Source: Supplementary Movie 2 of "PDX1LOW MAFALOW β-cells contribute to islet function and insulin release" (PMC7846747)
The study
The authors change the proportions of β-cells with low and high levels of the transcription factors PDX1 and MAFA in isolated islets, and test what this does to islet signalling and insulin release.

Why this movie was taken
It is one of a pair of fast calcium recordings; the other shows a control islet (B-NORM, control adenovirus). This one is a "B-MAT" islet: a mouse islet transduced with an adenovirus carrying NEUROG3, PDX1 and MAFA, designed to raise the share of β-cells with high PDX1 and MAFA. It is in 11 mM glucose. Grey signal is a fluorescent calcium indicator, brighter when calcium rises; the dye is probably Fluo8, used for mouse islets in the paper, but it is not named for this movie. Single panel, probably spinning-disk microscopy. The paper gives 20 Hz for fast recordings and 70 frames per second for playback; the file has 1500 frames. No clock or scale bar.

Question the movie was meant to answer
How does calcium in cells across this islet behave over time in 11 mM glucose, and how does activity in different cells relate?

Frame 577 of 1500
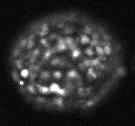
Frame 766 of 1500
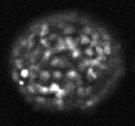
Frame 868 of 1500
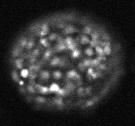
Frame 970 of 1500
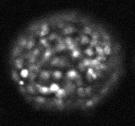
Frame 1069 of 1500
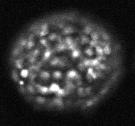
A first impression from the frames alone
One cell keeps its own clock beside a pulse participant, and its phase slides relative to the islet. Frames: the inner cell is faint through the first paired pulse. It brightens as its outer neighbour fades (about 577-728), is dim again at the third shared rise (868), and is already high before the fourth (1027). Near the fifth it dips and recovers earlier than its neighbour, by the notes' estimate. Its relation to the shared rises is therefore late, absent, then early, so it is neither fixed antiphase nor simple silence. The notes give r = -0.07 with its neighbour, while that neighbour correlates at 0.80 with a far cell. Inference: it may be a weakly coupled β-cell, or a δ- or α-cell with its own oscillator. Its early position in the last two events also allows it to be an occasional leader, but two events cannot show that.

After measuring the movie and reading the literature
One islet cell ignores the shared pulses
One cell in a mouse islet brightens in a few private steps and does not jump when its neighbours' shared calcium pulses begin, but the recording is too short to say whether it keeps a rhythm of its own.

The claim is that one cell in a B-MAT islet keeps its own clock beside a neighbour that joins the shared calcium pulses, and that its phase slides.

What counts against it comes first. The recording holds two large private steps of this cell, near frames 541 and 1009, and four clear shared onsets. A slow autocorrelation peak appears at 471-477 frames, but random traces match it in 4-24% of trials, and 24 of 45 spots have a slow peak above 0.2. My earlier high-pass test cannot settle this, because it misses the control islet's own slow pulses (1 of 55 spots). A clock is therefore neither shown nor excluded, and a sliding phase has no measured cycle to slide. A straight line explains 82% of the trace variance.

What is seen is independence in one cell. At 4 of 4 shared onsets it makes no raw jump in a 12-sample window (+1.1, -8.5, -5.3, -6.5), while its outer neighbour jumps by 54-86. Longer windows do show gains at the last one or two onsets (up to +12.0), so late weak participation is possible. Its steps at 541 and 1009 are confined to its own spot, and its trace survives unmixing from the neighbour. The reader's description of dimness through the first pulse, later brightening, and early rises before 1065 and 1358 holds; 'dim again at 868' is only a small dip.

Such cells are few: 3 of 45 spots here show no raw rise at any of four onsets, one of them an edge body, and 0 of 55 in the control islet. One islet each cannot test an effect of B-MAT. More loosely defined low-correlation spots occur in the control and both hM4Di movies.

Fixed antiphase is not established. Locally subtracted traces fall at every onset, but raw falls reach only the 0.06-0.07 tail and vanish in longer windows. Leading is unsupported by two events. Shared focus or dye drift may add to the ramp: 9 of 43 spots rise and 2 fall steadily.

Cause and cell type are untested. A weakly coupled β-cell and a δ- or α-cell fit equally without markers.

The source reports more stochastic B-MAT activity, with out-of-step rows in Fig. 4e and differing single-cell rhythms in human islets in Fig. 5o. PMC3554663 already describes unsynchronised minority cells in mouse islets. What is left is one cell's stepwise trace.

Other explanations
1. Slow focus or dye change supplies the underlying ramp (about 40% as contributor). For: 9 of 43 spots rise and 2 fall steadily. Against as whole cause: private steps, stable centroid. Axial drift could not be tested directly.
2. Own slow clock, near 470 frames (about 12%). For: autocorrelation peak at 471-477 frames; the raw level also rises near the extrapolated tick at about 1480 (220 to 235). Against: about three cycles, p 0.04-0.24, and slow peaks are common (24 of 45).
3. Fixed antiphase or paracrine suppression (about 12%). For: local and unmixed traces drop at 4 of 4 onsets (-9 to -23), null tail 0.000-0.002. Against: raw drop is at the 0.056-0.068 tail and vanishes in longer windows; surround and neighbour signals bias subtraction downward; windowed r goes from -0.86 to 0.01.
4. Occasional leader (about 2%). For: it rises before 2 of 4 onsets (1065, 1358). Against: it rises after, not before, the first; two events cannot show leading.
5. Crosstalk (under 2%). Against: opposite sign, survives unmixing.

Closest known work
- PMC7846747 (source; opened): same desynchronised B-MAT activity at population level; differs: no per-cell timing analysis.
- PMC3554663 (opened), nearest outside paper: in mouse slices, cells of types 4-6, assigned mainly to δ- and α-cells, were not synchronised with one another, and unlike types were never synchronous except types 1 and 2. Same: cells out of step with synchronised β-cells. Differs: slices, 6 and 12 mM glucose, no B-MAT.
- PMC5031557 (opened): hub and follower β-cells; background.
- PMC9007585 (opened): zebrafish, β-cell coupling stronger than δ or α coupling.
- PMC2269319 (tried, unavailable): title only, heterologous asynchronicity between α-, β- and δ-cells in mouse islets.
Left as new: only the description of one cell's stepwise trace.

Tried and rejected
- High-passed autocorrelation as proof of no clock: rejected, since it also fails on the slow-pulsing control (1 of 55).
- Slow autocorrelation as proof of a clock: p 0.04-0.24.
- Lagged correlation 0.57-0.59 at +120 to +126 frames: chosen from 161 lags, not used.
- Rises locked to pulse ends: 80th percentile, not significant.
- Antiphase from local subtraction: marginal in raw signal and window-dependent.
- Control spot (29,86) as a close match: withdrawn. It rises slowly (trend r 0.83) but its raw steps at onsets are +4.8, +15.2, +2.2, -14.0, so it is not a non-responder at all four.
- Matching the movie to Fig. 4e: no match found.

